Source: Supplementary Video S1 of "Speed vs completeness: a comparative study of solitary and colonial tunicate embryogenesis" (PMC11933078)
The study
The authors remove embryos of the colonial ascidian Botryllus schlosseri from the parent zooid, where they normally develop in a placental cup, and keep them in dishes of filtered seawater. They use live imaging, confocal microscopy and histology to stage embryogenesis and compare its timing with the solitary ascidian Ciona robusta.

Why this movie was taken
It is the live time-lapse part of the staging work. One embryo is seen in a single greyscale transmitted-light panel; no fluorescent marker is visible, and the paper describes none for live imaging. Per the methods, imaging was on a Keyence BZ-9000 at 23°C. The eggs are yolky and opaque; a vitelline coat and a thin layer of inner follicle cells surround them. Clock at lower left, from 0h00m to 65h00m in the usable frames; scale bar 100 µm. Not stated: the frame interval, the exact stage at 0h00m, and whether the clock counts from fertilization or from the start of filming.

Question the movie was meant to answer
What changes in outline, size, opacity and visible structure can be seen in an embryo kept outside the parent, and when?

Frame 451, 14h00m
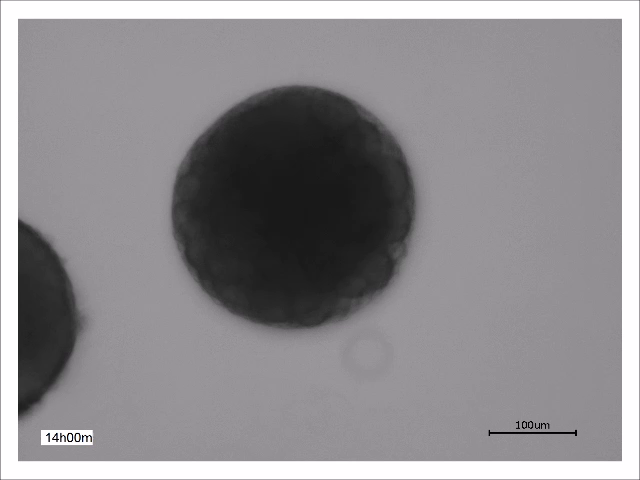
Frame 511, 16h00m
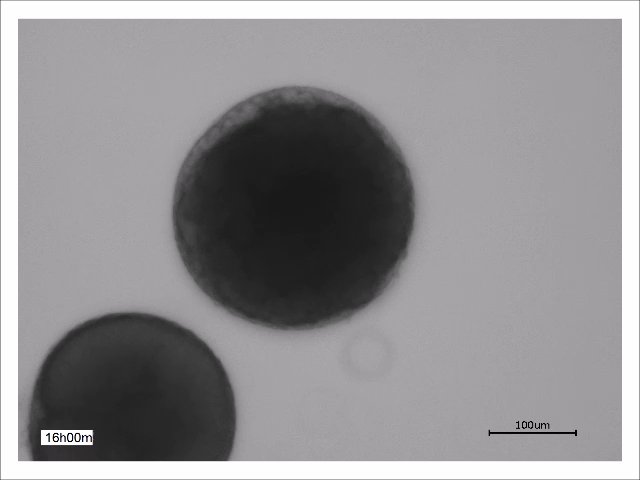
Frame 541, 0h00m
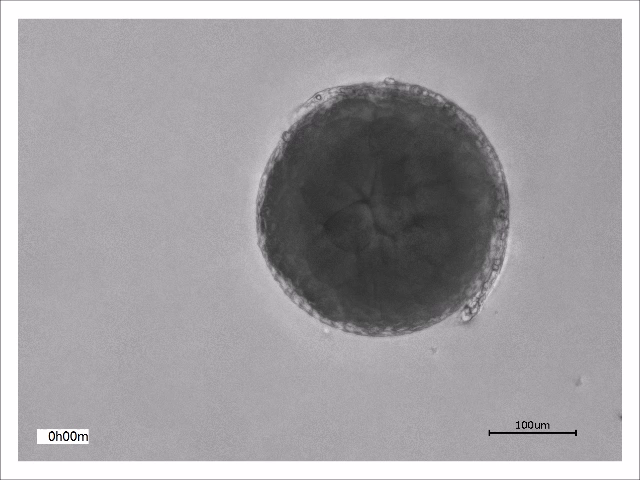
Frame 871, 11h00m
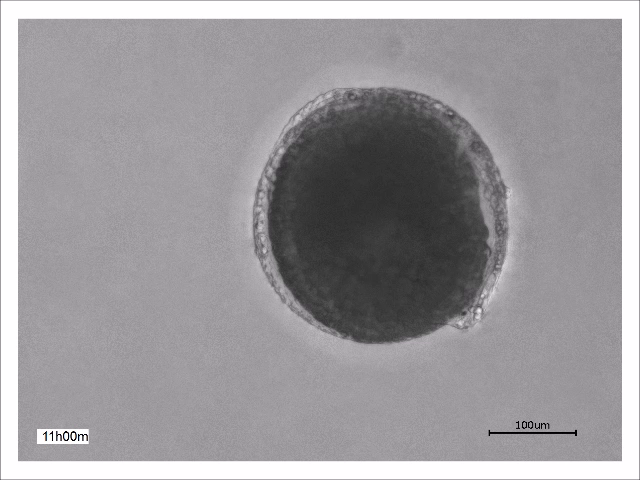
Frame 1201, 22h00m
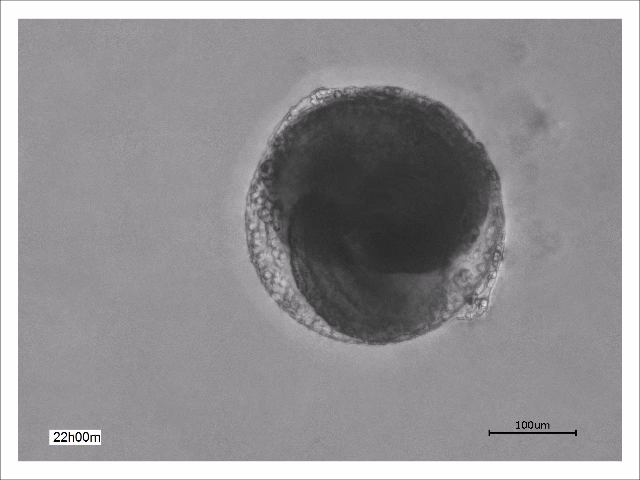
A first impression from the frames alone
Embryo turns inside a stationary coat just before tail formation, possibly a neurula rotation. Frames: the embryo draws away from its follicle layer and shows a flat flank at 11h-12h. By 13h a dark yolk mass and a paler region have swung into a new arrangement, and the taper follows by 14h-15h. The peeling follicle tag on the coat stays in place, so the embryo moved relative to its coat rather than the whole egg rolling. Established: in the solitary ascidian Halocynthia, neurulae rotate inside the vitelline membrane by epidermal cilia, and this rotation helps set left-right asymmetry. Inference: this turn comes at about the right stage for the same behaviour. Neither the background nor the notes link the turn to an active developmental movement. Images about an hour apart cannot separate slow active rotation from a passive slip once perivitelline space opens, and apparent turns at 1h and 9h count against a single stage-specific event.

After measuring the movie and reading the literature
Sea squirt embryo turns inside its still coat
In the one colonial sea squirt embryo filmed at this stage, the body swings by roughly 125-150 degrees inside a coat that stays still, within two hours just before the tail appears, but with one picture an hour the film cannot say whether the embryo drives the turn itself.

No test of cause can be run on this file, and the test for a pure in-plane turn was indecisive: a mirrored pattern fits about as well as a rotated one, and surface texture cannot be followed across the turn. What follows concerns one embryo.

A Botryllus embryo develops inside a vitelline coat covered by follicle cells. In the second clip a tag of loose follicle material marks the coat, so embryo and coat can be told apart. The film has one real image per hour.

The reader's observation holds. Over 27 hours the coat never turned by more than 1.5 degrees in an hour. The embryo stayed within about 6.5 degrees per hour until 10 h and pulled away from the coat by 11-12 h. It then changed direction by about 90 degrees by 13 h and by about 50 more by 14 h, rocked by 15-25 degrees until 17 h, and was quiet while the tail emerged. Interior brightness, outline, the clear gaps and the direction of the pale inner region agree; two of 26 hourly steps are large in both interior and outline. Direct comparison of 10, 11 or 12 h with 14 h gives 131-151 degrees. The earlier turn suspected at 9 h is not there; 1 h cannot be judged.

The stage is suggestive. If the second clip continues from the 16 h where the first stops, the turn falls at 28-30 hours after fertilization, and the authors put the late neurula at 29 and the first tailbud at 31. Ciona neurulae rotate inside the chorion from late neurula to early tailbud, and a drug that disturbs epidermal cilia stops them. But Ciona rolls about its head-tail axis. Here the pale region, which resembles the pharynx in the paper's figures, changes direction, so the head-tail axis itself seems to swing. The turn also follows the opening of the space, and smaller shifts recur at 21 and 24 h. Passive re-seating is therefore at least as likely as active rotation. A jolt at a water change is unlikely, since the background did not change at 13-14 h.

The paper does not mention the turn in the passages read or in Figures 1-5 and 8 and the two supplementary images. I found no report in botryllids, though older literature was out of reach. It is probably a new case of a known kind of event: seen once, cause untested. Filming several neurulae every 10-30 seconds and staining epidermal cilia would settle it; continuous directed turning would support the idea, a single slip would refute it.

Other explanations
1. Passive re-seating as the embryo loosens and lengthens, 0.5. For: gaps open from about 7 h and are wide at 11-12 h; rocking to 17 h and shifts at 21 h (+28.5, outline +17) and 24 h (-18, outline -31.5) with tail growth. Against: both large steps fall in two hours, and nothing obvious requires 140 deg.
2. Gravity righting of an unevenly yolky embryo (counted in 1). For: a tumble is not excluded. Against: cannot by itself drive a turn about a vertical viewing axis (inference; axis not stated in the paper).
3. Dish jolt or daily water change, 0.07. Against: background correlation unchanged at 13-14 h, while it falls at 16-17 h (0.79-0.80) and 46 h (0.75) when debris is seen. For: the coat centre moves more from 13 h (up to about 7 pixels at 15 h) than before, and a gentle water change leaving no debris would be missed.
4. Remodelling of tissue without body movement, 0.05. Against: outline, gap and interior agree. For: surface texture cannot be followed across the turn.
5. Whole egg rolling: excluded (coat within 1.5 deg).
6. Splice or exchanged embryo, below 0.02: same tag and follicle pattern (ring correlation 0.82 at 13 h).

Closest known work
Nearest, PMC5526266 (opened), Ciona: late neurulae rotate about the head-tail axis, clockwise, typically 2.5 turns, until early tailbud; omeprazole stops rotation and disturbs epidermal cilia. Same: stage window, movement at neurula, end at tailbud. Different: solitary species, axis, continuous film, mechanism tested. Left as new: a reorientation inside a fixed coat in one Botryllus embryo, cause unknown.
PMC8276506 (opened by keyword): cites Nishide 2012 and Tanaka 2019; no rotation data in the passages returned.
PMC8718802 (opened by keyword), Ascidiella table with dechorionated embryos: no neurula rotation found.
PMC7043131 (opened by keyword): no match.
Nishide 2012 (Halocynthia) and Thompson 2012 (Ciona cilia): not opened; known only as cited in PMC5526266.
Searches on Botryllus/Botrylloides found no report of such a turn; older and closed literature was out of reach.

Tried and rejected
Whole-egg roll: coat within 1.5 deg. Water-change jolt: no background change at 13-14 h; not wholly excluded. Correlation also dips at other hours, such as 40-41 h (0.83-0.84) and 51 h (0.62). Mirror test to separate turn from flip: indecisive. Fine-texture tracking: fails across the turn and at 14 h favours the mirror. Pale-patch centroid: unstable, replaced by ring phase, itself usable only at 6-15 h. Earlier turn at 9 h: not supported; at 1 h indeterminate. Sense of rotation and left-right side: not readable at one image per hour.

